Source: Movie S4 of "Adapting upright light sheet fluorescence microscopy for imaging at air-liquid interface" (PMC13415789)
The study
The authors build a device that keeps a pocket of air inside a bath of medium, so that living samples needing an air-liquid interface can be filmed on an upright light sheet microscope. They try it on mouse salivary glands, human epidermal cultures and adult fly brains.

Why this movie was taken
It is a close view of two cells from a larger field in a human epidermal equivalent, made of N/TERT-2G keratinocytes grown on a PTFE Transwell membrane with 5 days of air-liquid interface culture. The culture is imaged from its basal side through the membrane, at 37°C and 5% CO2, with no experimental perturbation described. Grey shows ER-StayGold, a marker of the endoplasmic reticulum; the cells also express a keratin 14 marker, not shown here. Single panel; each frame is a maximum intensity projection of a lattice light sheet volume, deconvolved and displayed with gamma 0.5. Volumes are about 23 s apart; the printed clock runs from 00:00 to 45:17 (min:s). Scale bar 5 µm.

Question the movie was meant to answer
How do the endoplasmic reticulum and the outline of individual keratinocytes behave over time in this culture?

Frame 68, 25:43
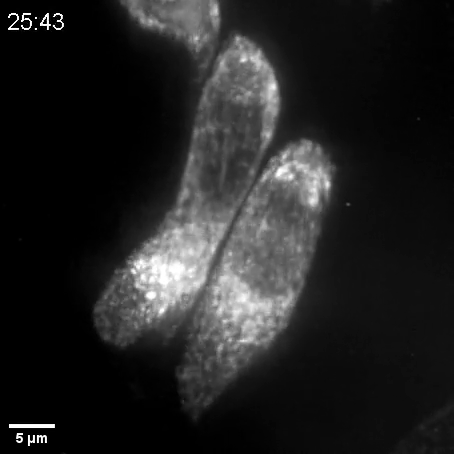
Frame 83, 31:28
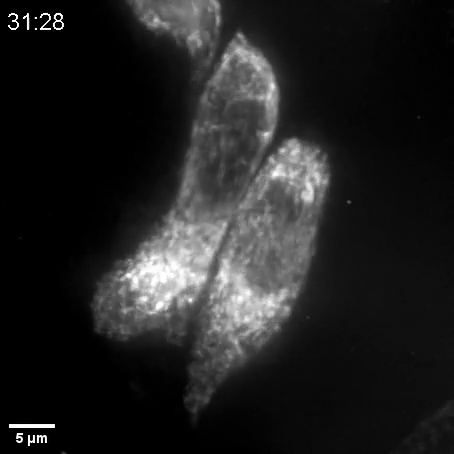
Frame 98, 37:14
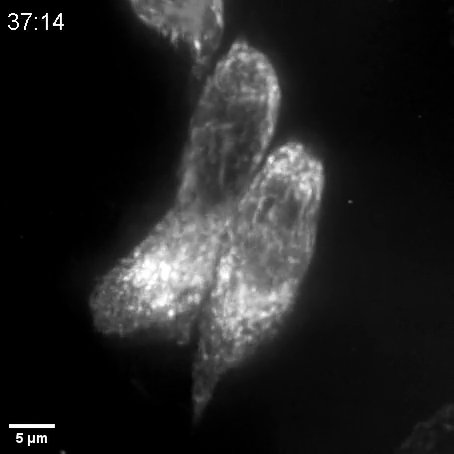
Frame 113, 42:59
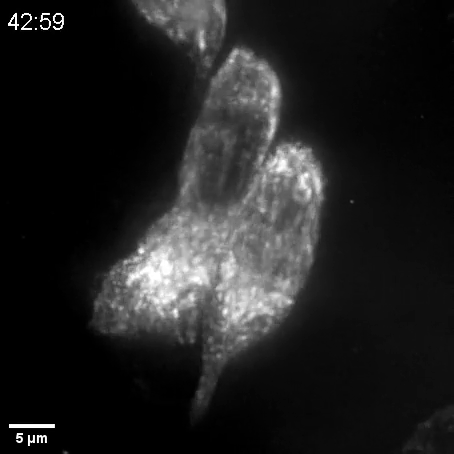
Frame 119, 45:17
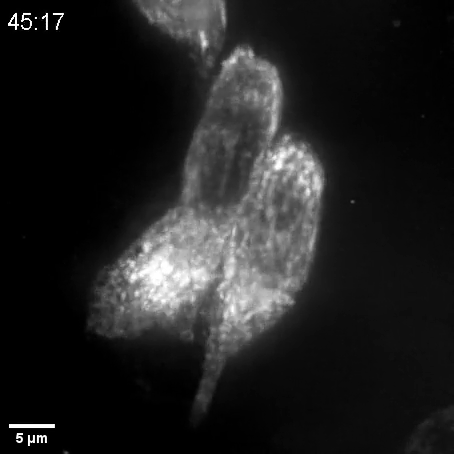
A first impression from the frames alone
The ER-free boundary disappears while reticulated ER appears over the lower nucleus, possibly one keratinocyte sliding over the other. Seen: a crisp ER-free line separates the cells for about 28 min. It is then lost beside the nuclei, by about frame 83, and along more of the mid-flank by frames 105-113. From about frame 85 a net of strands and loops lies over the lower nucleus, whose dark outline loses contrast, while the upper nucleus stays clear. The loss follows about 1.8 µm of sideways approach by the lower nucleus. Inference: a thin ER-containing sheet of the upper cell may extend over or under the lower cell, or the lower cell may be tilting or wedging in depth. Overlap of this kind could be an early step of layer exchange or delamination, a known route by which basal keratinocytes leave the basal layer. The new net over the nucleus could also be the lower cell's own ER.

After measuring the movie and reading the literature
Gap between two skin cells zips shut
In one pair of neighbouring cells in a lab-grown human skin layer, the dark seam between them disappears step by step over about 17 minutes in flattened images, which cannot show whether the cells pressed together, their shared wall tilted, or one slid over the other.

What cannot be settled comes first: whether one cell overlies the other needs depth sections, and the movie gives only projections. The cause is therefore untested, and everything below concerns one cell pair.

Two keratinocytes in a human epidermal equivalent lie flank to flank, each filled with labelled ER, with a dark ER-poor seam between. The first reader saw the seam vanish and a net appear over the lower nucleus, and suggested sliding.

The seam loss is real. Mid-flank depth falls from 0.39 to 0.15, a level found inside a cell; 9 of 13 segments close and 4, near the lower notch, stay open. It starts earlier than stated, beside the nuclei at about frames 62-64, and spreads both ways until about frame 106, about 17 minutes. The order does not depend on a threshold; the final closed fraction does (0.52-0.72). The outer edge stays sharp. The only other measurable seam stays, but it is a weak control. The seam was also shallower at the very start, so its depth can go both ways. Movie S3, the same acquisition, shows the onset only.

The net is less than claimed. The lower nucleus is veiled gradually from the first frame: 73% of that change is done by frame 60, when 14% of the seam loss is done. No layer appears at frame 85. Strands and loops do increase after about frame 88, but only at the upper end of the nucleus. Texture there shows no steady flow from the upper cell, with a tracker that recovers planted shifts. The veil is thus probably the lower cell's own ER.

Before most of the closure, the lower cell's outer flank moves about 1 µm toward the contact. The preferred reading, at about even odds, is that the cells press together and the wall tightens or slants by a few degrees (inference, assuming a wall about 9 µm high). ER gathering at a still-vertical contact is close behind: the old seam ends brighter than both flanks (132 against 107 and 110), and ER is known to flank desmosomes. A sheet crossing the nucleus is possible but poorly supported.

The paper does not report the event, although Fig. 3c happens to show the partly lost seam at 38:23. Overlapping epithelial neighbours with slanted walls are already described, and delamination has been filmed in human cultures with depth views. What is left is one timed, unremarked episode, most likely ordinary contact remodelling.

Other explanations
1) Vertical contact, ER filled in (about 30%): cortical ER of both cells gathers at a tightening contact. For: the old seam (87 grey when open) ends at 132 against flanks of 107 and 110, a ridge; ER tubules flank desmosomes in mirror image in keratinocytes (review opened). Against: the ridge may be two bright cell edges meeting or overlapping; no junction marker shown.
2) Upper cell's ER-containing sheet over or under the lower nucleus, early layer exchange/delamination (about 12%). For: upper cell broadens (left edge at s95 from -72 to -81 px); the late strands at the upper end of the nucleus do come after seam loss began; ER-labelled cells that look K14-poor overlie K14-positive ones in this culture. Against: 73% of nuclear veiling precedes frame 60, when 14% of seam loss is done; dark holes stay open; texture over the nucleus does not stream steadily from the upper cell (+3.2 px in frames 78-85, in that direction, then +1.1, 0, -0.2), although the tracker recovers a planted 3 px shift in 6 of 6 frames. No layer change seen in 45 min.
3) Imaging artefact other than projection (about 5%). Against: outer edge, neighbouring seam (weak control) and notch (mostly kept).
4) Fusion or ER continuity between cells (about 3%): no evidence.

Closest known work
Nearest: PMC5357043 (passages opened), review stating that spread epithelial cells often overlap by crawling over the top or extending protrusions underneath each other, giving a 'slouching' lateral membrane that later straightens. Same: the overlap geometry. Different: migrating wound epithelia and opposite direction. Left as new: only the filmed, timed, outward-spreading loss of one ER seam in one pair of keratinocytes in an epidermal equivalent, cause unknown.
PMC13759492 StrataChip (opened): live basal-cell delamination in human air-liquid cultures with real depth views; actin and DNA labels.
PMC11317759 (opened): reviews mirror-image ER tubules at desmosomes; the primary paper, Bharathan 2023 (PMC10960982, sharing authors with this study), could not be opened.
PMC5849617 (opened) and PMC13120672 (opened): delamination in organotypic culture and mouse epidermis; no ER seam in the passages read.
PMC7099034 (opened): live organelles in an epidermal equivalent, granular cells. PMC7723264 (opened): keratinocyte migration in scratch wounds.

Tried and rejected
Global blur, bleaching or splice: not supported (weak neighbour-seam control). A new ER layer over the whole lower nucleus at frame 85: rejected, brightness rises from frame 1 and strands increase only at the upper end. Texture front crossing from the upper cell: not found; tracker passed a planted-shift check 6 of 6. Threshold dependence of the zipper: order of spread holds threshold-free, final closed fraction does not (0.52-0.72). S3 as a second viewing angle: registered (r = 0.985), seam lost in the same order, but different rendering and gamma prevent a parallax conclusion. Second pair in S3: no clean seam to measure.

